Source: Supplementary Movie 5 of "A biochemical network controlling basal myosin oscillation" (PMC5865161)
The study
The authors film the follicle cells, the epithelium around the developing Drosophila egg chamber, in dissected, cultured ovaries. They study how non-muscle myosin II at the basal side of these cells is regulated over time.

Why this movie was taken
It follows the myosin phosphatase subunit Flapwing (Flw) together with myosin II in a representative wild-type follicle cell, with no drug treatment. Flw is the catalytic subunit of the phosphatase that removes the activating phosphate from the myosin regulatory light chain. Flw-YFP (a protein trap reporting endogenous Flw) is green and MyoII-mCherry (tagged regulatory light chain) is red. Left panel: merge; middle: Flw alone in grey; right: MyoII alone in grey. Confocal imaging, focal plane about 1 µm beneath the basal surface; one frame every 0.5 min, clock in minutes from 0' to 15'. Scale bar 5 µm. The dashed yellow square in the first frame appears to mark a local basal medial region used for measurement, as in the matching figure. The egg chamber stage is not stated for this movie.

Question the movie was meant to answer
How do the levels and positions of Flw and myosin II at the basal side of the cell behave over time, and is there any relation between them?

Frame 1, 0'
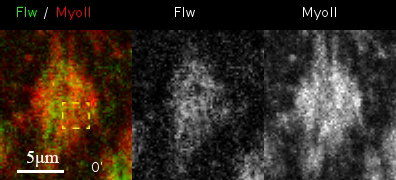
The basal surface of a follicle cell carries a contractile cortex that, together with its neighbours, squeezes the egg chamber against its surrounding matrix. In other work, parallel actin bundles here run across the chamber's long axis, and during mid-oogenesis myosin II on them rises and falls over several minutes, out of step between neighbours. Rho1 and Rho kinase favour phosphorylation of the regulatory light chain, which promotes filament assembly and contraction; the phosphatase containing Flw reverses this. The movie asks whether Flw is a steady brake or itself changes in level and position along with myosin.

At the start, this cell is in a myosin-rich state: MyoII fills its medial basal region in dense patches, while most of the adjoining area is much dimmer, consistent with neighbours being at different phases. Parallel MyoII streaks leave one end of the patch, probably following actin bundles, which are unlabelled. Flw is also enriched in this cell, so the brake is already present where the motor has gathered. Their overlap is incomplete, with MyoII extending to lateral flanks where Flw is weak. The tagged light chain reports myosin accumulation, not phosphorylation, and one frame cannot tell whether either protein is rising or falling.

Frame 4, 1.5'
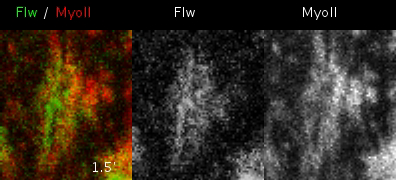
The cell is leaving its myosin-rich state, and it does so unevenly. MyoII still fills the medial patch at 0.5', then thins by 1' and 1.5' into a few longitudinal streaks, as filaments probably disassemble or leave the actin bundles. Flw does not fall with it: it stays in the medial region and gathers into a more fibrous streak, so the balance there shifts from motor toward phosphatase. The strongest remaining MyoII is in clumps on one flank, partly beyond the original patch, where Flw is weak.

This fits Flw promoting local myosin release, but the opposite flank also lost MyoII with little Flw, so falling Rho kinase activity could contribute. Focal drift alone would not explain Flw's persistence.

Meanwhile an adjacent region, probably a neighbouring cell, gains both MyoII and Flw, supporting out-of-step cycles and suggesting that phosphatase accumulates during myosin's rise as well.

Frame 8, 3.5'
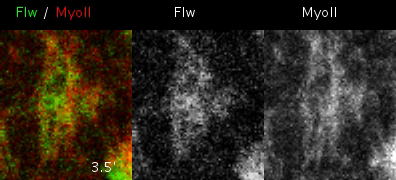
The cell continues to relax, and the decline now reaches the lateral flank that had kept the most MyoII. The clumps there merge and peak at 2', shrink from 2.5' and are only a faint patch by 3.5', so release on this flank lags the medial region by a minute or more. MyoII that remains in the medial region lies in longitudinal strands, mainly along its sides, probably filaments still held on actin bundles.

Medial Flw does not drop in parallel. Its streak at 1.5' was short-lived; it disperses by 2' into a broad medial mesh that persists and is densest centrally at 3.5'. On the flank, by contrast, Flw brightens at 2', just as MyoII peaks there, dims by 3' and is back at 3.5' when MyoII is low. Phosphatase may therefore gather where myosin is densest, then remain or return as it leaves. That fits dephosphorylation helping filaments disassemble, although reduced Rho kinase input would look the same.

The adjacent cell stays rich in both proteins, so bleaching or general focal drift is unlikely to explain the loss, and the two cells remain out of step.

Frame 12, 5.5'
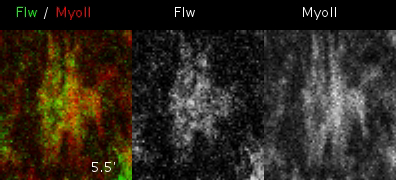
The cell stops losing myosin and begins a partial re-engagement that crests within the interval. MyoII regathers by 4' in two foci, one on each side of the medial region. By 4.5' only one remains as a dense medial focus, and by 5.5' it has spread into longitudinal strands as the total slips slightly, probably as filaments reassemble and distribute along actin bundles. The lateral flank that had faded recovers by about a fifth, sending out a thin strand from 4.5' onward. A renewed Rho kinase input could drive this, though myosin flow from nearby cortex is possible, and neither is measured here.

Flw does not leave to permit the rise: its medial mesh persists with little change, and on the flank it becomes stronger at the same time as MyoII or slightly ahead of it. Abundant phosphatase therefore does not by itself keep myosin off the cortex, which weakens the simple reading of phosphatase as an off-switch; the balance with kinase input, or Flw's activity, probably matters.

The adjacent cell now does the reverse, losing much of its MyoII from about 4' while Flw stays relatively strong. That repeats the order seen here at first, with motor falling before phosphatase.

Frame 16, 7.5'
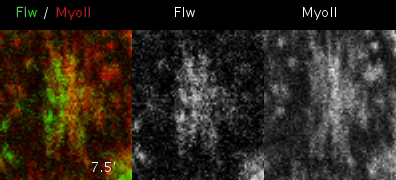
The cell loses the myosin it had regained: a second relaxation brings MyoII at 7' to a level as low as at 3.5' or lower, before the first sign of recovery at 7.5'. The remaining motor draws into a dominant longitudinal strand through the medial region, probably filaments sharing one actin bundle or a few close ones. The lateral flank loosens too: its compact patch turns diffuse from 6.5', and the thin strand at its edge becomes patchy. The rise and fall from 3.5' to 7' took about 3.5 minutes, shorter than the 6.6-minute period reported as typical for control cells at later stages (PMC4759631).

Flw again does not fall in parallel. Its medial mesh keeps nearly the same strength through 7', although it thins on the flank as MyoII there disperses. It is strongest on the side of the dominant strand where MyoII has dropped most, so phosphatase outlasts motor there. That would fit local phosphatase limiting filaments, yet the flank loosens with declining Flw, so local kinase input probably matters too.

The adjacent cell regains MyoII by 7–7.5' where Flw had stayed, again showing that resident Flw does not prevent reassembly. Round MyoII spots scattered around the cell at 7.5' lack matching Flw and could reflect a slight focal shift, so I would not read them as contractile foci.

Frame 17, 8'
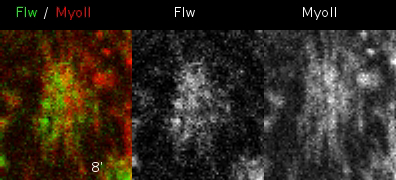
The cell begins to re-engage after its second low. MyoII that was concentrated along one continuous longitudinal line at 7.5' now lies in a broader medial mesh with a few dense foci, while a thin strand persists on the lateral flank. Signal rises on the side that had been nearly bare, and the cell gains MyoII overall, so filaments are probably assembling on neighbouring actin bundles rather than only changing places. The whole tissue also jolts sideways by about 0.7 µm in this half minute; a small focal change could have come with it, so the size of the gain is less certain than usual.

Flw remains medial and becomes more compact, thinning toward one end. MyoII and Flw move together with the tissue, and the side-by-side offset between them, about 1 µm between their centres, is unchanged. The broader MyoII mesh now reaches into the Flw-rich side, so phosphatase there does not prevent new build-up.

The round MyoII spots persist and move with the surrounding tissue, still with little Flw, so they are probably real structures rather than a momentary focal effect, though their identity is unclear.

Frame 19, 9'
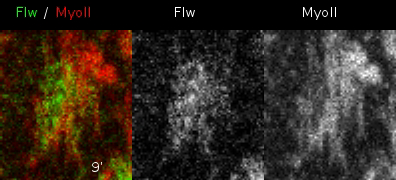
The cell's renewed myosin rise becomes lopsided. MyoII appears as a patch near one end of the lateral flank by 8.5', and by 9' it is dense and joined to the neighbouring round clump and the medial strands. Local filament assembly under renewed Rho kinase input is likely, though the clump also shifts toward the new patch, so some gathering by cortical flow is possible. This makes me revise the warning at 7.5': at least this one round spot may belong to a contractile cluster, although without a membrane marker it could lie in a neighbour.

Flw gains only faintly around the new cluster within this minute. Its bulk stays medial, so the cluster is poor in phosphatase, while MyoII thins slightly on the medial side where Flw is strongest. The offset therefore widens, to about 1.6 µm between the two centres, consistent with myosin building fastest where the brake is weak. It is not exclusion, however: toward the opposite end both proteins fork along similar longitudinal strands, probably the same actin bundles.

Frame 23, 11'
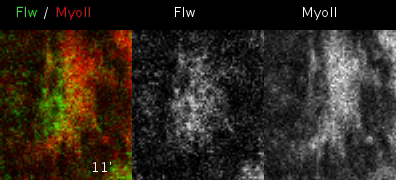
The cell gathers its lopsided myosin into a broad medial band, at first by losing it elsewhere and only at the end by adding more. The flank cluster seen at 9' is short-lived: MyoII beside the round clump spreads out by 9.5', and the clump fades to a faint remnant by 10–11'. MyoII also thins on the Flw-rich side, so the cell's total falls until about 10.5'. The future band holds its level meanwhile, filling the gaps between strands, then brightens by 11'. Filaments are probably assembling across several neighbouring actin bundles under kinase input. Some may have moved in from the cluster, but the clump mostly dims in place.

Flw stays as the band forms, becoming most compact toward one end of the medial region by 10.5'. It overlaps the band's near side and is strongest just beside it, so the offset persists without exclusion. A thin MyoII strand on the Flw-rich side also sharpens by 10.5–11', with some Flw along it.

Around the fading cluster Flw rises a little at 9.5', half a minute after MyoII peaks, but stays far below its medial level. The cluster's loss where Flw was scarce weakens my 9' suggestion that a weak brake favours build-up: low phosphatase did not sustain myosin there.

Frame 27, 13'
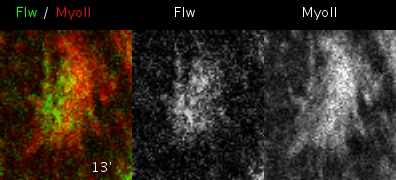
The cell's myosin build-up reaches its peak and spreads into phosphatase-rich cortex. The MyoII band is densest around 12', then by 12.5–13' fans out at one end into oblique strands and fills much of the formerly dim zone beside it, as the total starts to slip. Filaments are probably assembling on more actin bundles; the splaying could also mean that tension is pulling the bundles out of parallel.

Flw extends further into the band at 12–12.5' and now rises in amount as well, by about a tenth across the medial region, peaking near 12.5', half a minute after MyoII. It then condenses into medial foci by 13'. The two proteins overlap more, so the side-by-side offset shrinks. This fits Flw being recruited with or just after myosin, though a half-minute difference is a single frame, and co-recruitment is not shown directly.

The thin MyoII strand on the Flw-rich side fades after 12' while some Flw remains along it, again motor before phosphatase. On the opposite flank, a small MyoII cluster returns by 13' with little Flw.

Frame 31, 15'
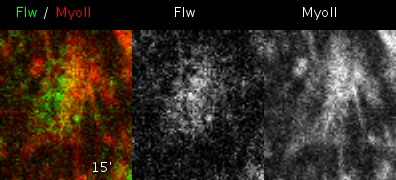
The cell steps down from its myosin peak, with the remaining motor concentrating in one part of the medial region. The MyoII band loosens by 13.5', when most of the drop occurs, and its spread over the Flw-rich cortex thins; the total then changes little. By 14.5–15' MyoII is densest in a medial focus from which narrow strands diverge, probably filaments left on fewer actin bundles; tension could also be gathering them. The small flank cluster swells into a compact clump by 14' and loosens by 15' with little Flw, again a brief local pulse without obvious phosphatase recruitment.

Flw is compact at 13.5' and already back near its usual level; it then loosens without further loss, keeping its medial mesh beside and partly over the band. A neighbouring region is brighter in MyoII and Flw by 13.5', which argues against general bleaching.

Across the movie, MyoII in the cell varies more than twofold while total Flw varies by roughly a tenth either way. Flw stays medial as myosin falls and rebuilds, often outlasting it, but shifts and strengthens locally where myosin gathers. That suggests a persistent, locally variable brake working against changing kinase input, although phosphatase activity and causality are not shown.

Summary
Myosin II at the basal side of a follicle cell pulls on the actin bundles lying there. Rho kinase favours filament assembly through light-chain phosphorylation, and the phosphatase containing Flw opposes it. In this movie, the cell began rich in medial MyoII (0–0.5'). It lost most of the excess by 1.5' in the medial region and by 3.5' on the lateral flank. A smaller second pulse crested at 4–4.5' and decayed to another low at 7'. MyoII then rose lopsidedly, with a short-lived flank cluster around 9', dipped by 10.5', and built a broad band to its third and strongest crest near 12'. By 15' it had stepped down to a focus with diverging strands.

Flw stayed mainly medial throughout. It shifted between mesh, streak and foci; its total varied by roughly a tenth either way, while MyoII varied more than twofold. An adjacent region, probably a neighbouring cell, was rich in MyoII from 1.5' to 3.5' while this cell was falling, with Flw highest near 3.5', so the cycles were out of step. Kinase activity, phosphorylation and tension were not measured.

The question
The movie answers it partly. Both proteins change over time and share the medial basal region. MyoII swings strongly across the whole cell, whereas Flw changes mainly locally. In small medial areas about 3 µm across, like the marked square, the two tend to rise and fall together, best matched with Flw simultaneous or half a minute behind. The correlation is moderate, about 0.4 on average, and weaker before the tissue jolt at 8' than after it. The clearest cases are the medial Flw peak at 12.5' after the MyoII peak at 12', and the gain of both in the adjacent region by 3.5'. Flw also outlasts MyoII (1.5–3.5', to 7', and in the adjacent region after 4'), yet it is present while MyoII rebuilds. The relation is therefore neither simple exclusion nor strict parallel change. It fits phosphatase accumulating with or just after myosin and then helping to remove it, a delayed negative feedback. In other work, loss of flw makes basal myosin stronger and its pulses irregular, in place of a 6.6-minute rhythm (PMC4759631), so the phosphatase matters for timing. One cell with three uneven crests, sampled every half minute, cannot establish a lag or causality; many cells and faster sampling are needed.

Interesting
First, MyoII and Flw often sit side by side, clearly at 11' and 15'. The offset grows during the movie, from about half a micrometre or less around 4' to about 1.6 µm at 9'. Flw may mark cortex that myosin has just left, or the two may bind different structures; at stage 9, other work finds Flw in dots along the actin and myosin bundles (PMC4759631). The offset is clear but its meaning uncertain, and the tissue jolt at 8' could have tilted the focal plane. Local space–time correlation with an actin label would help, as would local optogenetic Rho1 activation followed by tracking Flw.

Second, small flank clusters of MyoII come and go with little Flw (9–10', 13–15'), apart from a faint rise half a minute after the first one peaks. Lower kinase input or cortical flow may end these pulses, or a little Flw may be enough. Confidence is low, because cell borders are unlabelled. A membrane marker with a Rho kinase reporter, and the same clusters filmed after Flw depletion, would test this.

Third, MyoII strands splay out by 13' and diverge from a focus at 15'. Uneven contraction may be bending the actin bundles, or filaments may be assembling on bundles already oblique. The shape change is clear and the cause is a guess. Actin imaging with laser cuts of single strands would separate these.

